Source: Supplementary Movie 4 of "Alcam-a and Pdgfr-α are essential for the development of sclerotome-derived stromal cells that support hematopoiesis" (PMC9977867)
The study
The authors film live zebrafish embryos to follow stromal cell progenitors (SCPs), which arise from cell clusters on the ventral side of the tail somites and contribute to the caudal hematopoietic tissue, a blood-forming niche. They test what the cell adhesion molecule Alcama and the receptor Pdgfr-α do in these cells.

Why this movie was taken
To look at a cell expressing a mutant Alcama, Alcama-ΔN, which lacks the two N-terminal Ig-like domains known to mediate homophilic adhesion and is fused to eGFP. The construct was injected at the 1-cell stage into a Tg(cspg4:Gal4; UAS:RFP) embryo, so only some cells carry it (mosaic). Green marks cells expressing Alcama-ΔN-eGFP; red (RFP) marks cells in which the cspg4 driver is active, including neighbours without the mutant. Left panel: RFP and GFP overlay; right panel: GFP only, in grey. Fluorescence time-lapse from 23 hours post-fertilisation, one image every 6 min, for about 17 h by the printed clock (h:min:s). Scale bar 10 µm.

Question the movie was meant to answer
How do the shape, protrusions and position of an SCP expressing Alcama-ΔN change over time?

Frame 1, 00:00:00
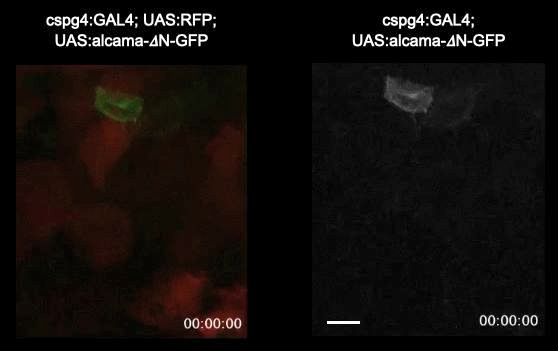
Stromal cell progenitors (SCPs) emerge from clusters on the ventral side of the tail somites and move out to help build the caudal hematopoietic tissue. To leave, such a cell must loosen from its cluster, extend protrusions and keep enough contact with its neighbours to move in order. Alcama, an immunoglobulin-family adhesion protein, can bind Alcama on an adjacent cell through its N-terminal domain [PMC4533223]. Alcama-ΔN lacks that region. In other cell types an N-terminally truncated form acts as a dominant negative on adhesion between cells [PMC4533223], and in melanoma cells it reduced clustering but increased motility [PMC3383762]. It probably interferes with intact Alcama here too, but its effect on movement cannot be assumed. Mosaic expression tests the effect in single cells while neighbours without the construct follow their normal course.

At the start, the cell with the strongest Alcama-ΔN-eGFP is compact and blocky, about 14 by 10 µm. The fusion protein outlines its edge, as expected for a membrane protein, with a brighter internal streak that could be a membrane fold or secretory compartment. The cell is not inert: one fine process a few micrometres long reaches from its lower edge, probably the ventral side. A fainter Alcama-ΔN cell lies beside it. An RFP-positive neighbour just below already tapers away from it, and other RFP cells lie farther off. Migration cannot be judged from one frame.

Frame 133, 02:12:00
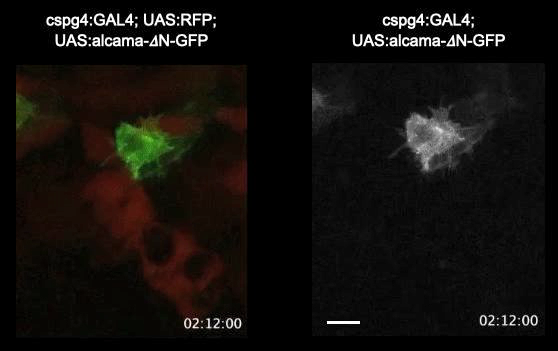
The Alcama-ΔN cell has become highly protrusive, so losing the N-terminal adhesion domains does not stop it from building protrusions. It stays compact for about an hour, with only fine ventral filopodia and one spiky corner, then puts out more spikes and a short ventral process from about 01:06. At 01:42 a faint ventral thread reaches about 16 µm from its narrowed ventral end, and it is gone six minutes later as the cell rounds up. By 02:12 the cell is larger and angular, with fine spikes on several sides. These resemble actin-based filopodia, and their spread suggests that no single leading edge dominates yet. Its fainter companion stretches alongside.

The cell body shifts about 14 µm, mostly ventrally and fastest after the first hour, but the RFP tissue dorsal to it shifts almost as far (about 13 µm) and the RFP neighbour below similarly. Tissue growth or stage drift can therefore explain most of it. Brighter GFP probably reflects accumulating fusion protein, though a focus change could add to it.

RFP-positive cells without detectable Alcama-ΔN now form a continuous strand ventrally. A rounded cell seen at 01:06 extends processes by 01:24; later the strand curves around round, unlabelled spaces, possibly occupied by other cells. The mutant cell's ventral tip still appears to meet this strand, so it has not visibly detached.

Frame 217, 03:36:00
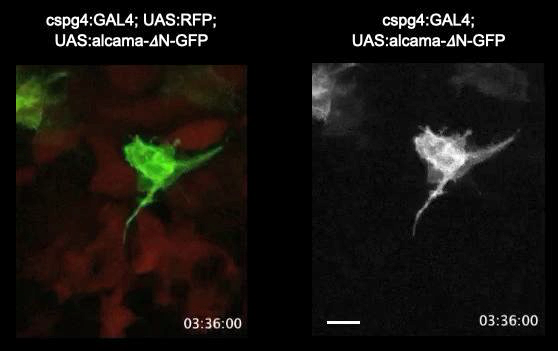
The Alcama-ΔN cell has changed from spiking in all directions to favouring one axis, reaching ventrally while its body lags behind the RFP cells in front of it. Fine filopodia are densest until about 02:36 and fewer later. Ventral threads lengthen from 03:00, and by 03:18 one is 18-19 µm long. It does not simply mature: by 03:24 it has drawn back to about 11 µm as a forked loop, then by 03:30 it is about 20 µm again and now thicker and brighter, which it still is at 03:36. This suggests actin-driven probing with retraction and regrowth, followed by membrane and cytoskeleton filling the shaft. So the cell can choose a direction without the N-terminal adhesion domains.

The body moves about 5 µm ventrally, no more than the RFP tissue dorsal to it, so it is probably carried with that tissue. The bright RFP-positive cells on its ventral side meanwhile spread and branch away. The gap opened between them is now crossed mainly by this process, which runs along a cleft between RFP cells. It may be following them or holding a last contact; optical overlap cannot prove adhesion.

A second, dimmer arm on the opposite side, along with the faint veil beneath the body, may belong to the companion cell. Whether the lag reflects impaired Alcama adhesion is untested here.

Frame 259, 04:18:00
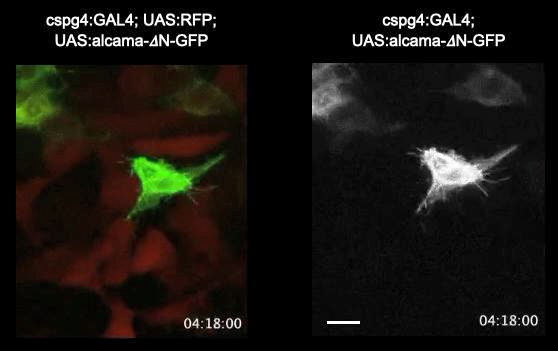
The Alcama-ΔN cell withdraws its long ventral process in steps and returns to short-lived probing, so thickening of the shaft did not make it last. The process has fallen to about 12 µm by 03:42, leaving a small knob at its tip, to a thin thread of about 8 µm at 03:48 and to a short point by 03:54. That speed suggests active retraction, perhaps because its tip gained no lasting hold. A hooked thread about 14 µm long appears dorsally at 03:48 and is gone by 03:54. Filopodia surround the body at 04:00, and the same ventral corner reaches out again as a faint thread of about 10 µm; by 04:12 a broader ventral extension with a veil-like base has formed, and it persists at 04:18.

Protrusion and directional choice therefore still work, but persistence is poor. Weak adhesion could explain this, although normal SCPs may probe similarly. The body shifts about 5 µm ventrally, of which the dorsal RFP tissue shares about 3 µm, while the nearest ventral RFP cells do not move away, so the gap narrows slightly. Those cells keep remodelling around rounded unlabelled spaces. The dim opposite arm persists, whether it belongs to this cell or its companion.

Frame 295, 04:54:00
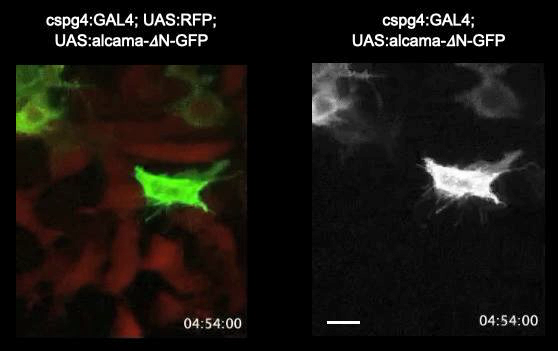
The Alcama-ΔN cell repeats its extend-and-withdraw cycle, now with two ventral processes at once, then settles into a stretched, four-cornered shape. The earlier ventral extension narrows and brightens into an arm about 12 µm long by 04:30, while the other ventral corner pushes out a club-tipped process of 8-10 µm. The club has collapsed towards the body by 04:36 and the arm by 04:42. Such quick loss fits actomyosin retraction of tips that gained no firm hold, and the arms may also have competed for membrane and actin. Fine filopodia replace them, some lasting only one or two frames.

By 04:54 the body lies roughly parallel to the elongated RFP cell dorsal to it, perhaps guided by surrounding tissue. It shifts 3-4 µm ventrally, but that RFP cell shifts similarly, so little active migration is shown. A fainter Alcama-ΔN cell nearby also extends a slender curved process, so probing is not peculiar to the brightest cell.

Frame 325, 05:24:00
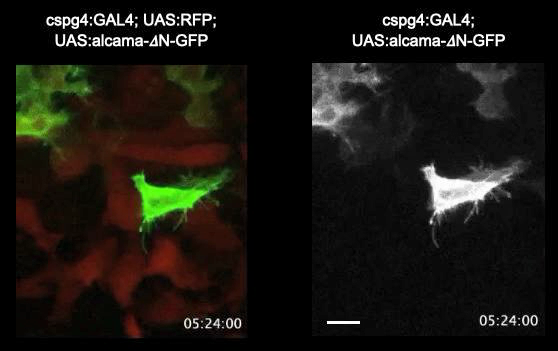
The Alcama-ΔN cell keeps testing its surroundings and re-forms from a four-cornered body into a wedge, moving its ventral reach from one corner to the other. At 05:00 one ventral corner carries a smooth, necked knob about 5 µm across, while a kinked thread about 10 µm long extends from the ventral side near the opposite corner. Six minutes later the knob is gone, with short spikes in its place, and the thread has withdrawn. The knob could be a pressure-driven bleb or a retracting process that swelled; one time point cannot separate them.

From 05:12 the knobbed corner is drawn in and the opposite one lengthens, until by 05:24 it bears a fine new thread of about 9 µm, ending near the ventral RFP-positive cells. Six minutes is too brief to call this contact stable.

The body advances only 2-3 µm ventrally, some of it shape change or tissue shift. The dim arm's edge now bristles with fine filopodia, its ownership still unclear. Frequent probing with little displacement fits poor anchorage, but needs an unmutated comparison.

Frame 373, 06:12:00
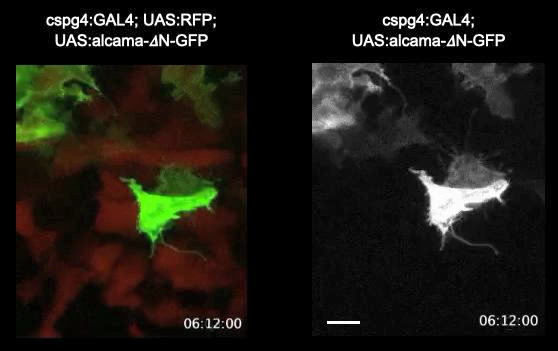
The two Alcama-ΔN cells now behave as distinct neighbours: the bright one stays nearly in place while probing, and its dim companion rounds up and reaches dorsally. The dim arm whose ownership was unclear probably belongs to the companion, since from 05:48 it swells into a dome with a sharp brightness step against the bright cell. By 06:12 it bears radiating filopodia, one about 11 µm long.

The bright cell's 9 µm ventral thread is lost within six minutes, so that contact did not hold. Short spikes replace it, and by 06:00 they build into a forked, foot-like extension. By 06:12 the foot has withdrawn and a thin thread of about 17 µm curves along the ventral RFP cells, while the dorsal corner extends a kinked process. Growth therefore remains vigorous, but sites turn over.

The body shifts only about 3 µm, partly shared by the dorsal RFP cell. Another Alcama-ΔN cell, dorsally, keeps a long curved process from about 05:48, so the truncation does not make every protrusion short-lived.

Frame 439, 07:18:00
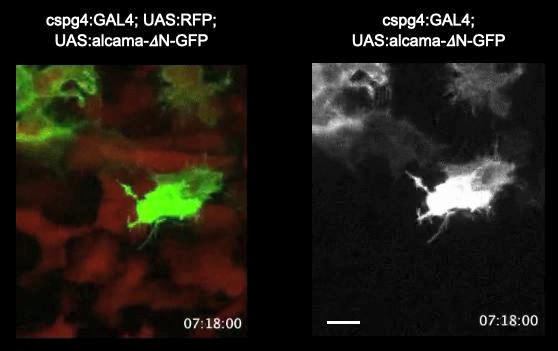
The bright Alcama-ΔN cell gives up its ventral reach and contracts from a wedge into a compact block, ending with no net ventral progress. The 17 µm thread is gone by 06:24. The ventral tip then shortens, and its edge draws back about 4 µm by 07:18, probably by actomyosin contraction. Probing continues: several fine threads sprout ventrally at 06:54, are gone by 07:06, and a new one of about 10 µm appears at 07:18.

One process does persist. The dorsal-corner arm stays throughout while its tip changes from kinked to knobbed, hooked and beaded, so not every site turns over, as I implied earlier. It may be a longer-lived attachment holding the body back.

The companion flattens from its dome, and by 07:06 the sharp border between the two cells is broken by a brighter veil, suggesting that the bright cell spreads over or under it. Overlap alone cannot show adhesion. The dorsal Alcama-ΔN cell's long process, still visible at 06:30, also withdraws.

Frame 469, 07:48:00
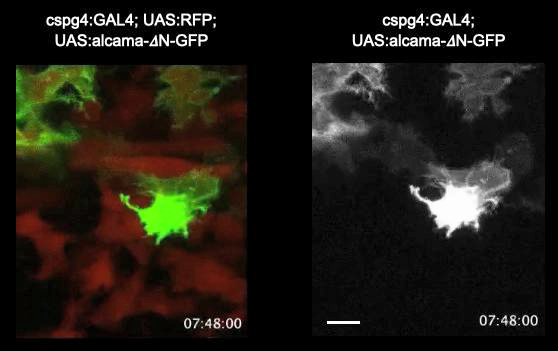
The bright Alcama-ΔN cell resumes ventral probing and its body moves about 4 µm ventrally, recovering the earlier contraction, though surrounding RFP cells share part of the shift. Short spikes line its ventral edge until 07:30. A broad-based process then grows from 07:36 and by 07:42 is a hooked thread about 17 µm long, reaching among the ventral RFP cells. Six minutes later it is gone and only stubby teeth remain, again fitting rapid actin-driven extension without a lasting hold.

The dorsal-corner arm persists and lengthens slightly, but its tip also moves about 5 µm ventrally. This weakens my idea that it holds the body back; it may be towed, or attached to tissue that itself moves.

As the bright body moves away, dorsally placed membrane stays continuous with the companion, so the veil I assigned to the bright cell probably belongs to the companion. By 07:48 fine filaments fan from its end above the arm. The two cells still touch or overlap, so they have not visibly separated. Beyond the companion's other end a still fainter, rounded Alcama-ΔN cell becomes clear between 07:18 and 07:48, so the bright cell probably has two dim neighbours rather than one.

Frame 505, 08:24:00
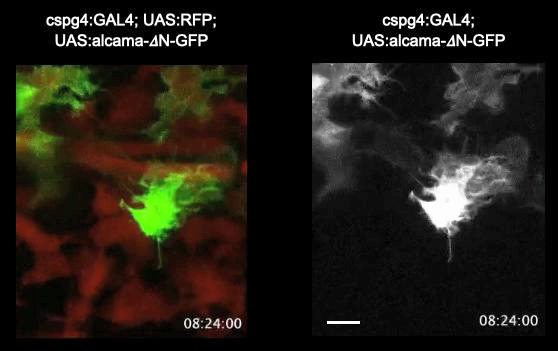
The bright Alcama-ΔN cell shifts its effort dorsally, spreading membrane over or beneath its companion, and again makes no clear ventral advance. A dorsal thread about 10 µm long appears at 08:00, continuous with a bright ridge running into this cell. It bends into a longer hook by 08:12 and is largely gone at 08:18. From 08:12 the ridge broadens into a sheet, frayed into filaments by 08:24, probably actin-rich ruffles and retraction fibres. At least this dorsal membrane seems to belong to the bright cell, though overlap with the companion leaves ownership uncertain.

Ventrally, short threads come and go until a straight one of about 9 µm appears at 08:24. The dorsal-corner arm shortens and its base thickens while its tip stays nearly in place, and the body shifts a few micrometres toward it. This partly revives the idea of a real attachment bearing traction, although reshaping could contribute.

The more dorsal Alcama-ΔN cell also grows a ventral lobe from 08:18, so extension remains possible without the N-terminal domains.

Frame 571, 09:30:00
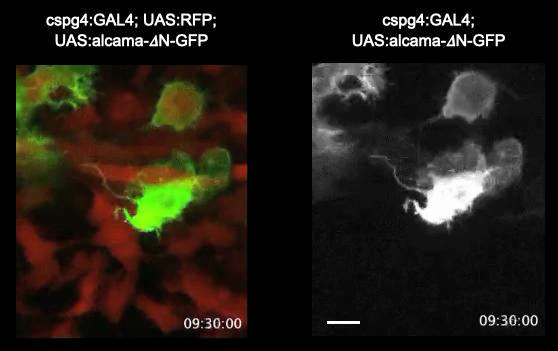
The bright Alcama-ΔN cell still probes without advancing: its body widens along the dorsal RFP cell, with no net ventral gain. A ventral thread of about 13 µm at 08:42 is lost by 08:54, and by the end only short spikes remain on that side. By 09:30 a kinked thread of over 20 µm instead runs dorsally across the RFP cell, so even very long processes form without the N-terminal domains. The dorsal-corner arm persists, though its tip keeps changing.

The frayed dorsal membrane smooths into two dim lobes, with a sharp brightness step against the bright cell. This favours the dim neighbours as their owners, correcting my last assignment: one lobe lies where the companion was, the other where the fainter rounded cell appeared.

The dorsal Alcama-ΔN cell tapers at 09:18, then rounds to about 15 µm by 09:30, trailing a probable retraction fibre. It may be entering mitosis, or simply losing its hold. Ventrally, an RFP cell without detectable construct divides: it rounds to about 11 µm at 08:48-08:54 and is two separate bodies at 09:00. One daughter then elongates into a curved strand reaching the mutant cell, while the other spreads beside it, so these progenitors are still proliferating as they build the ventral network.

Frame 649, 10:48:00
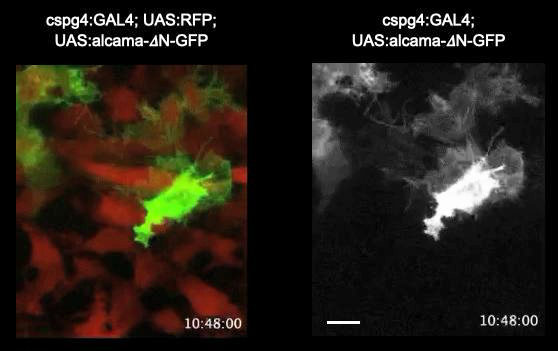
The dorsal Alcama-ΔN cell divides, settling the earlier doubt: its rounding was mitotic, not simple loss of hold. The sphere at 09:30 is already two touching bodies at 09:36, one blebbing at its far side, and both flatten and spread by 09:54. By 10:48 the daughters bristle with filopodia, and a long branched thread near them may be theirs. A second, much dimmer Alcama-ΔN cell beside the bright one also divides: it draws up into a sphere of about 14 µm at 10:18, is two rounded bodies of about 10 µm at 10:24, and spreads beyond recognition from 10:30. Division and respreading thus do not require the N-terminal domains in these cells.

The bright cell itself does not divide but becomes an oblique spindle. Its ventral corner narrows into a foot that persists from about 10:06 and thickens by 10:48, the longest-lived ventral extension for some time, perhaps through better anchorage. Its tip gains only 3-5 µm and the body does not follow. Most threads remain transient: one of about 15 µm at 10:36 is gone by 10:42. A side thread is less so, staying from 10:00 to 10:24 while its bend changes. The dorsal end keeps probing among the dim lobes, which each show a nucleus-like disc at 09:54, supporting two separate cells.

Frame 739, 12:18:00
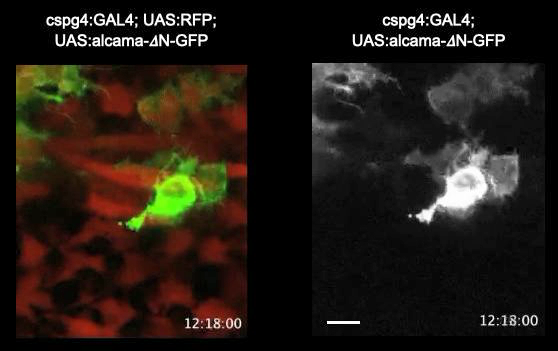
The bright Alcama-ΔN cell pulls its mass back into a compact, rounding body while its ventral foot survives as a thin-necked stalk, so the protrusion persists but does not draw the cell forward. The foot narrows by 11:18, and its tip ends about 6 µm more dorsal and swung sideways, with the body slightly dorsal too. This weakens my suggestion of better anchorage: the foot is long-lived, but its tip slips or is towed. From 11:30 a bright speck lies just beyond the tip, nearly detached by 12:00, perhaps membrane left on a retraction fibre too thin to resolve.

By 12:18 the body is about 13 µm across, around a dim, nucleus-like oval. Contraction or early mitotic rounding could explain this; no division is visible. Dorsally, fine threads fan out at 12:00, some along the RFP cell, then mostly shorten. The two dim lobes contract, and a gap bridged by strands opens beside one, suggesting looser contact. Farther dorsally, a previously bristling dim cell becomes smoother.

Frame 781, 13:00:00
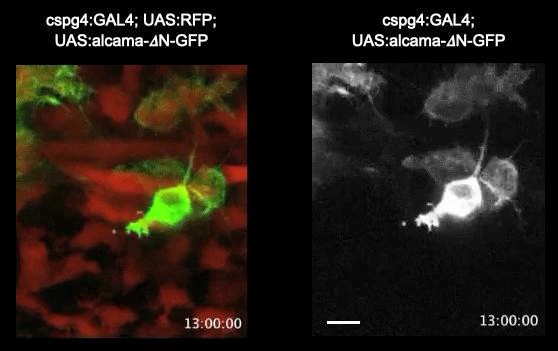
The bright Alcama-ΔN cell stops rounding and moves mass back toward its ventral foot, while drawing partly clear of its dim neighbours. The thin neck thickens from about 12:36 until body and foot merge into a wedge, and the body shifts about 3 µm ventrally. The foot tip advances less, so this probably reflects contraction or cytoplasmic flow into an anchored foot, although the neighbours share some of the shift. The nucleus-like oval stays distinct and no division follows, so contraction now explains the earlier rounding better than mitosis.

As overlapping membrane clears, the dim neighbours resolve as two separate cells, one elongated and one rounded, with a gap beside the latter crossed by a streak that persists from 12:30. Contact therefore seems reduced, not lost.

Probing continues: a ventral thread of about 10 µm at 12:36 is gone by 12:48. A short dorsal cone then becomes a process of nearly 20 µm by 13:00, ending near the farther dorsal cell; attachment there is unproven.

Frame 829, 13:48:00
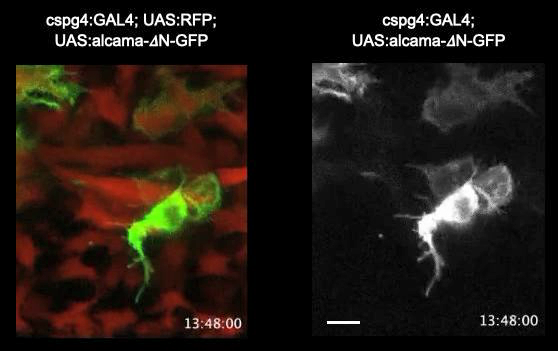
The bright Alcama-ΔN cell reverses its polarity, withdrawing its dorsal process and investing in a ventral one that survives longer than most earlier threads. The dorsal process thickens and forks at 13:06, then shortens to a small point by 13:48, so any attachment near the farther dorsal cell did not last. Between 13:12 and 13:24 the existing foot sends out a fork-tipped ventral process of about 17 µm among the RFP cells. It loses roughly a third of its length by 13:30, but then thickens and by 13:48 has regrown to about 20 µm, with side branches. Partial retraction followed by regrowth suggests that the shaft is supported by cytoskeleton, while the tip keeps probing.

The nucleus-like oval moves about 4 µm ventrally but the foot hardly advances, so the cell is probably still redistributing its contents. The rounded dim neighbour again abuts the bright cell, so the reduced contact I described was at most temporary. The bright speck drifts farther off, now apparently a detached fragment.

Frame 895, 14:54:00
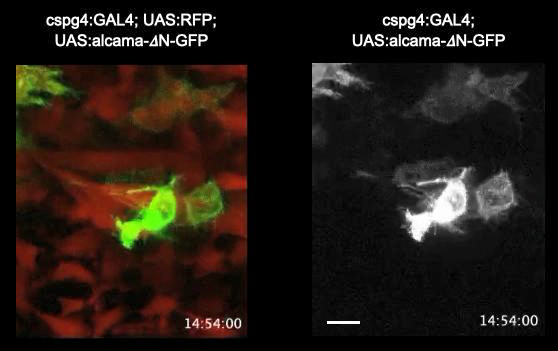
The bright Alcama-ΔN cell dismantles its ventral process and shifts its reach dorsally, so cytoskeletal support of that shaft, which I inferred from its thickening, did not make it last. The process halves to about 10 µm by 14:00, is a short fork by 14:18 and is drawn into a blunt, spiky foot by 14:54. A wavy side thread of about 17 µm at 14:00 is lost within six minutes.

Meanwhile, the dorsal end builds a branched process that becomes a single arm of about 25 µm at 14:30, running along the RFP cell, perhaps guided by it. The arm is not simply lost: it shortens by 14:36, extends again to nearly 30 µm at 14:48 and is back to roughly half by 14:54. A site can therefore persist while its tip extends and retracts. The nucleus-like oval slips only about 2 µm dorsally while the foot hardly moves, so alternating reaches again yield no clear advance.

The rounded dim neighbour becomes angular, and a dark gap of about 3 µm separates it from the bright cell by 14:54. Their contact therefore seems loosened again; weakened Alcama adhesion could contribute, but unseen fine bridges or out-of-focus membrane may remain.

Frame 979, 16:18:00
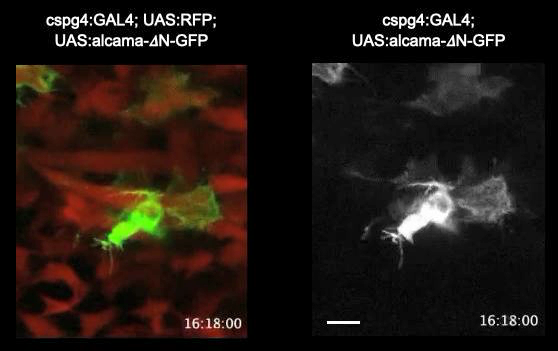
The bright Alcama-ΔN cell makes some of its longest probes yet, in opposite directions at once, but again keeps almost none and gains no clear ventral ground. Its ventral foot carries a sinuous thread of about 25 µm along the ventral RFP cells, present from 15:12 to 15:30, and a second that grows from 12 µm at 15:18 to about 20 µm at 15:24. While these are out, a thread also leaves the dorsal end from 15:24 and reaches about 20 µm at 15:30, so a dorsal reach does not require the ventral ones to be withdrawn first. By 15:36 only short, bent processes remain ventrally. The dorsal end then extends a hook-tipped arm of about 25 µm along the RFP cell at 15:48, which shortens to roughly half by 16:00. Actin assembly and retraction therefore remain strong; lasting anchorage or traction may be what fails.

The nucleus-like oval and foot drift sideways by about 5 µm, but a ring-like ventral RFP cell shifts similarly, so tissue movement may explain much of this. Body and foot end as one oblique wedge.

The rounded dim neighbour spreads from about 11 to 17 µm and abuts the bright cell again. The loosening I described was thus temporary, and the truncated protein has not caused lasting separation.

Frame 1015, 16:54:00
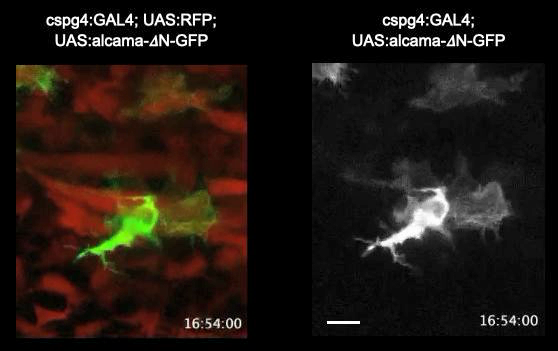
The bright Alcama-ΔN cell converts part of a probe into a longer foot: its ventral end extends even though its nucleus barely follows. Short spikes at 16:24 give way to a tip process that reaches about 17 µm at 16:36 and falls to roughly half by 16:42. The foot behind it then thickens and tapers, and by 16:54 its tip lies about 12 µm beyond the earlier blunt end, running obliquely along the tissue. Cytoplasm and cytoskeleton probably fill behind the probe, perhaps with a better hold, but previous thickened processes were later lost.

The nucleus-like oval shifts by no more than about 2 µm, while the ventral RFP cells move about 3 µm, so this is elongation rather than migration of the cell body. A side thread branches ventrally, while the dorsal arm shortens and a ragged flank extension softens into a dim veil. The dim neighbour still abuts the cell. Whether poor translocation comes from the missing adhesion domains remains open without an unmutated SCP in the same tissue.

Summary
SCPs leave clusters beneath the tail somites by extending actin-rich protrusions, gaining traction and adjusting adhesion to neighbours. Alcama-ΔN lacks the domains for homophilic adhesion and probably interferes with intact Alcama. The bright mutant cell is compact at 00:00, spiky by 02:12 and extends an 18 µm ventral process at 03:18. This process shortens, regrows thicker by 03:30 and is withdrawn by 03:54; repeated probing and retraction follow. Most displacement occurs by 04:54, about 26 µm ventrally, but dorsal RFP tissue moves about 21 µm in the same time. From 08:24 to 16:54 the body nets only about 5 µm ventrally. Some extensions persist, including the dorsal-corner arm (06:12-09:30) and a ventral foot from 10:06, but most threads vanish within minutes. The cell rounds at 12:18 without dividing, reaches dorsally and ventrally by up to 25-30 µm, and elongates ventrally at 16:54. Meanwhile, RFP-positive cells without detectable construct build a branching ventral network, one dividing at 09:00, and two other mutant cells divide, at 09:36 and 10:24.

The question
The movie answers the descriptive question clearly for one cell, but not what the mutation causes. The cell changes from block to spiked body, wedge, rounded cell and elongated form (00:00, 02:12, 08:24, 12:18, 16:54). It forms many filopodia and long processes, but few last (03:30-03:54, 07:42-07:48, 15:24-15:36). Protrusion and, in other mutant cells, division are intact. Poor movement is less certain: the early shift is mostly shared with dorsal RFP tissue, and the later near-stall coincides with that tissue standing still. In the study's companion movie, a cell expressing full-length Alcama moves about 45 µm ventrally in six hours, against about 31 µm here, but its dorsal RFP tissue also moves farther (about 33 against 24 µm). That cell stays joined to a neighbour by an Alcama-rich link in every image from 06:00 to 07:42; the mutant's long threads are mostly briefer. One cell of each kind, in differently moving tissue, cannot assign the difference to lost adhesion.

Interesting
1. The bright cell sends long reaches dorsally and ventrally in turn (13:00, 13:48, 14:30, 15:48) and once both ways together (15:24). Opposing cues or unstable polarity could explain this. The reaches are clear; a strict switch between them is not, and the cause is uncertain. Compare reporters of actin and Rac activity in mutant and control SCPs, with and without Pdgfr-α inhibition.

2. A mutant neighbour separates from the bright cell by a visible gap, then abuts it again (14:54, 16:18). Other adhesion molecules, such as cadherins, or simple crowding could restore contact. I am moderately sure of the gap, but not of adhesion. Test with volumetric imaging, a junction reporter and laser ablation of one neighbour.

3. A membrane speck lies beyond the foot from 11:30 and drifts farther away by 13:48. It could be membrane left on a retraction fibre, a migrasome-like body or debris. I am fairly sure of the separation, but not of its identity. Test with higher-resolution membrane imaging and a tetraspanin marker, and count specks in control SCPs.

